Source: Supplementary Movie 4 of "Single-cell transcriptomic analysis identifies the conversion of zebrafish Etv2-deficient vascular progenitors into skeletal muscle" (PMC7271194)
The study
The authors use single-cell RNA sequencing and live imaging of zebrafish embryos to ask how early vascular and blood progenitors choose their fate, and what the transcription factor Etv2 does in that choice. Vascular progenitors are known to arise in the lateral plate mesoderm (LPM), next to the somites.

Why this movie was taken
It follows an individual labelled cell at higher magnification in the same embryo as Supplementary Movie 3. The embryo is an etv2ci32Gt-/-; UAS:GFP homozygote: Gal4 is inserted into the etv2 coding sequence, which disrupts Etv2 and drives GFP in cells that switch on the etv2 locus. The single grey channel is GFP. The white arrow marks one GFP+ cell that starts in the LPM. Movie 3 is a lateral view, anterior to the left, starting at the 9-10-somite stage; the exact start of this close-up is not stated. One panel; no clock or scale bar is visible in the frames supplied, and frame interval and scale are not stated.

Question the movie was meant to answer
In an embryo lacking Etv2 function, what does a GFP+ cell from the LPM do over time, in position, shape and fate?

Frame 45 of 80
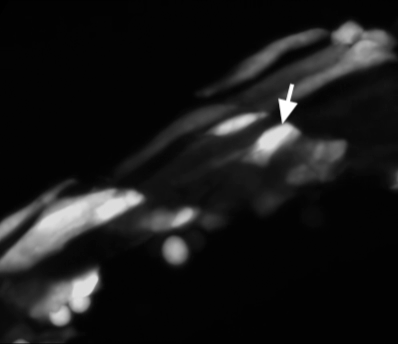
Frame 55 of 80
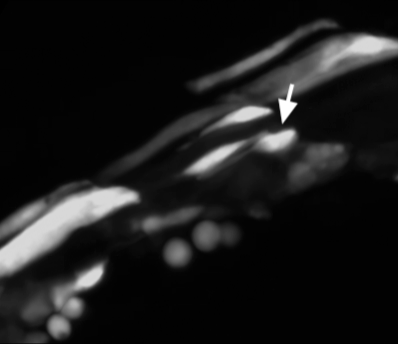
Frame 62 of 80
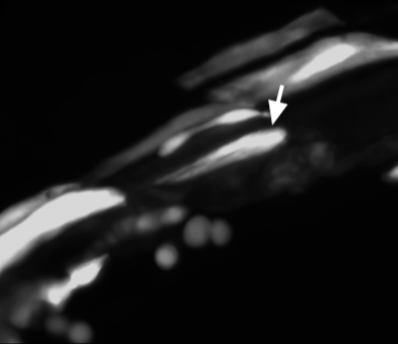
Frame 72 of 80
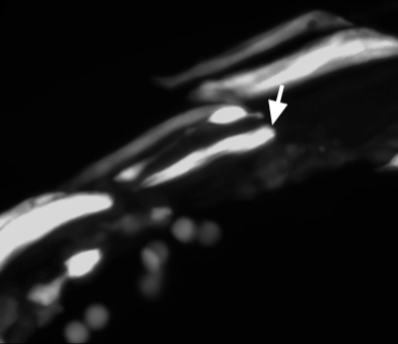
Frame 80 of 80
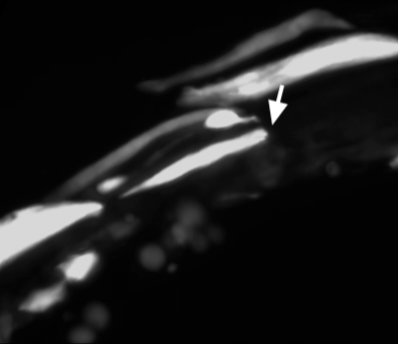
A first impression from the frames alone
A short oval cell becomes a long, uniformly dim fibre almost at once and stays dim to the end: possible fusion with an unlabelled muscle cell. Seen: the cell is a short, fairly bright oval at frames 37-39. By frame 41 it is replaced by a long, smooth, dim fibre, and this keeps its form while nearby fibres reach the display ceiling by frame 80. The earlier note measured peak GFP roughly halving while total GFP changed by about a quarter. Known: cytosolic GFP spreads through a syncytium when a labelled myoblast fuses with an unlabelled fibre. Inference: sudden dilution followed by persistent low brightness fits one Gal4-positive nucleus in a larger shared cytoplasm. The arrowed cell instead lengthens slowly by filling a protrusion. LPM-derived cells may therefore enter muscle in two ways: by joining a resident fibre, or by forming a fibre themselves.

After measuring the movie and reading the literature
Labelled cell abruptly becomes a long dim fibre
In one embryo lacking Etv2, one short bright GFP cell turned into a fibre at least twice as long and less than half as bright within one frame, with most of its signal kept; fusion with an unlabelled muscle fibre would explain this but was not tested.

The tests that would prove fusion (a host nuclear or membrane marker, a nucleus count, the raw z-stack) cannot be run on these movies, and I found the event in one cell of one embryo. What follows is the best reading of that single event.

A GFP+ cell just anterior to the arrowed cell changes suddenly. At frames 38-40 it is a bright spindle 21-25 um long; in frame 41 it is a smooth dim fibre reaching towards the anterior somite border. Movie 3, a wider view of the same embryo, shows the same change at 40->41 with no bright cell left behind. Drift is 0.2 px, other structures change by 0-6%, and the movie's gain steps fall at other frames.

Length at least doubles (22.7 to 46.5 um), median width does not fall (5.2 to 5.5 um), ridge brightness drops to 0.39, and the summed signal stays at 0.81-0.98. A cell that only stretches should thin and keep its GFP concentration. Dilution at unchanged width is most simply explained by mixing with unlabelled cytoplasm, that is, fusion with a resident fibre (inference, about 55%).

Several measurements weaken this. The volume estimate rises 2.3-fold, but it wanders about twofold at other times. The fibre's anterior third is thinner than the spindle was. Total signal may have fallen by up to a fifth. The cell had also doubled in length between frames 37 and 38 without dilution. Rapid elongation with flattening remains possible, and published work finds that zebrafish fast myoblasts normally span the myotome before fusing. A bright cell leaving and a dim fibre entering the imaged depth is less likely.

Two parts of the first note fail. The fibre is not uniform, since it tapers in brightness, and it does not stay dim: the ridge rises from about 45 to 109 by frame 80. Persistent dimness cannot be used as evidence for one donor nucleus, and 'two modes of entry into muscle' rests on one cell each.

No clear repeat was found in the two other embryos examined in part (Movies 1 and 5). Movie 2 was not analysed.

The source paper reports elongation and differentiation. Fig. 4m shows the dim fibre unmarked at 700 and 1200 min, and no returned text, supplement or review passage mentions fusion. Fig. 3 and Supplementary Figs 10 and 13 were not viewed as images. Since these GFP+ fibres are fast type, and fast fibres fuse, fusion here would be a new case of a known kind. A mosaic transplant with a host nuclear colour would decide.

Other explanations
1. Rapid single-cell elongation with flattening or swelling (about 28%). For: zebrafish fast myoblasts elongate to span the myotome while mononucleate and fuse later (PMC2543113); the cell had just elongated 11 -> 21 um in one frame (37->38); the fibre's anterior part is thinner; projection hides thickness. Against: median width not reduced, single step, large loss of brightness; the arrowed cell lengthens over tens of frames and stays bright (by eye; not measured with the same tool).
2. Swap by focus or movement: bright cell leaves the imaged depth, dim fibre enters (about 12%). For: z-range unknown; signal falls somewhat; a round cell nearby appears/disappears around then. Against: Movie 3's wider view shows the same change with no bright cell left behind; neighbours stay in register.
3. Fusion with another weakly GFP+ cell such as the veil beneath (about 4%); the veil stays near 20 grey levels in frames 40 and 41.
4. Display, splice, bleaching or saturation artefact (about 1%): gain steps lie elsewhere, neighbours unchanged.

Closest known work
Nearest opened: PMC2543113 (by keyword): zebrafish fast myoblasts elongate stepwise to span the myotome before fusion. Same tissue; differs in that a cell of about 23 um becomes somite-length and diluted in one frame, and it expresses an Etv2-locus reporter.
PMC6185967 (opened by keyword): only one fusing partner needs Myogenin in zebrafish, in mosaic fibres; differs in being ordinary myocytes.
PMC7271194 (opened, source): conversion to fast muscle by elongation; fusion with a resident fibre not found.
PMC8219707 (abstract only): fibroblasts that switch on a myogenic programme fuse into fibres; conceptually close.
PMC3236731 (abstract only): Jamb/Jamc in zebrafish fast-precursor fusion. PMC3708712 (abstract only): reverse conversion, muscle to endothelium by Etv2.
Left as new: one probable instance of an Etv2-deficient, etv2-reporter cell joining a fibre.

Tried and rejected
Watershed segmentation merged or truncated the fibre (frames 41, 48) and its neighbour sums after frame 40 are unusable. A check profiles ran into the neighbour, so its totals (which suggested a rise in conc*vol) were discarded. Cylinder volume kept only as a weak measure because it fluctuates about twofold at other times. One-frame dilution scan of Movie 4: 17 hits, including this event (x0.48); others appeared to be small, round or moving objects but were not each inspected. Movie 3 scan 52 hits (this one x0.45) and Movie 5 scan 83 hits (many from title removal) were too unspecific to count events. Dorsal posterior group, frames 30-42, has other dim fibres emerging from overlapping cells, too confused to call. Template matching of Movies 3 and 4 failed; matched by eye. No equal measurement was made on the arrowed cell, so the comparison with it is visual only.

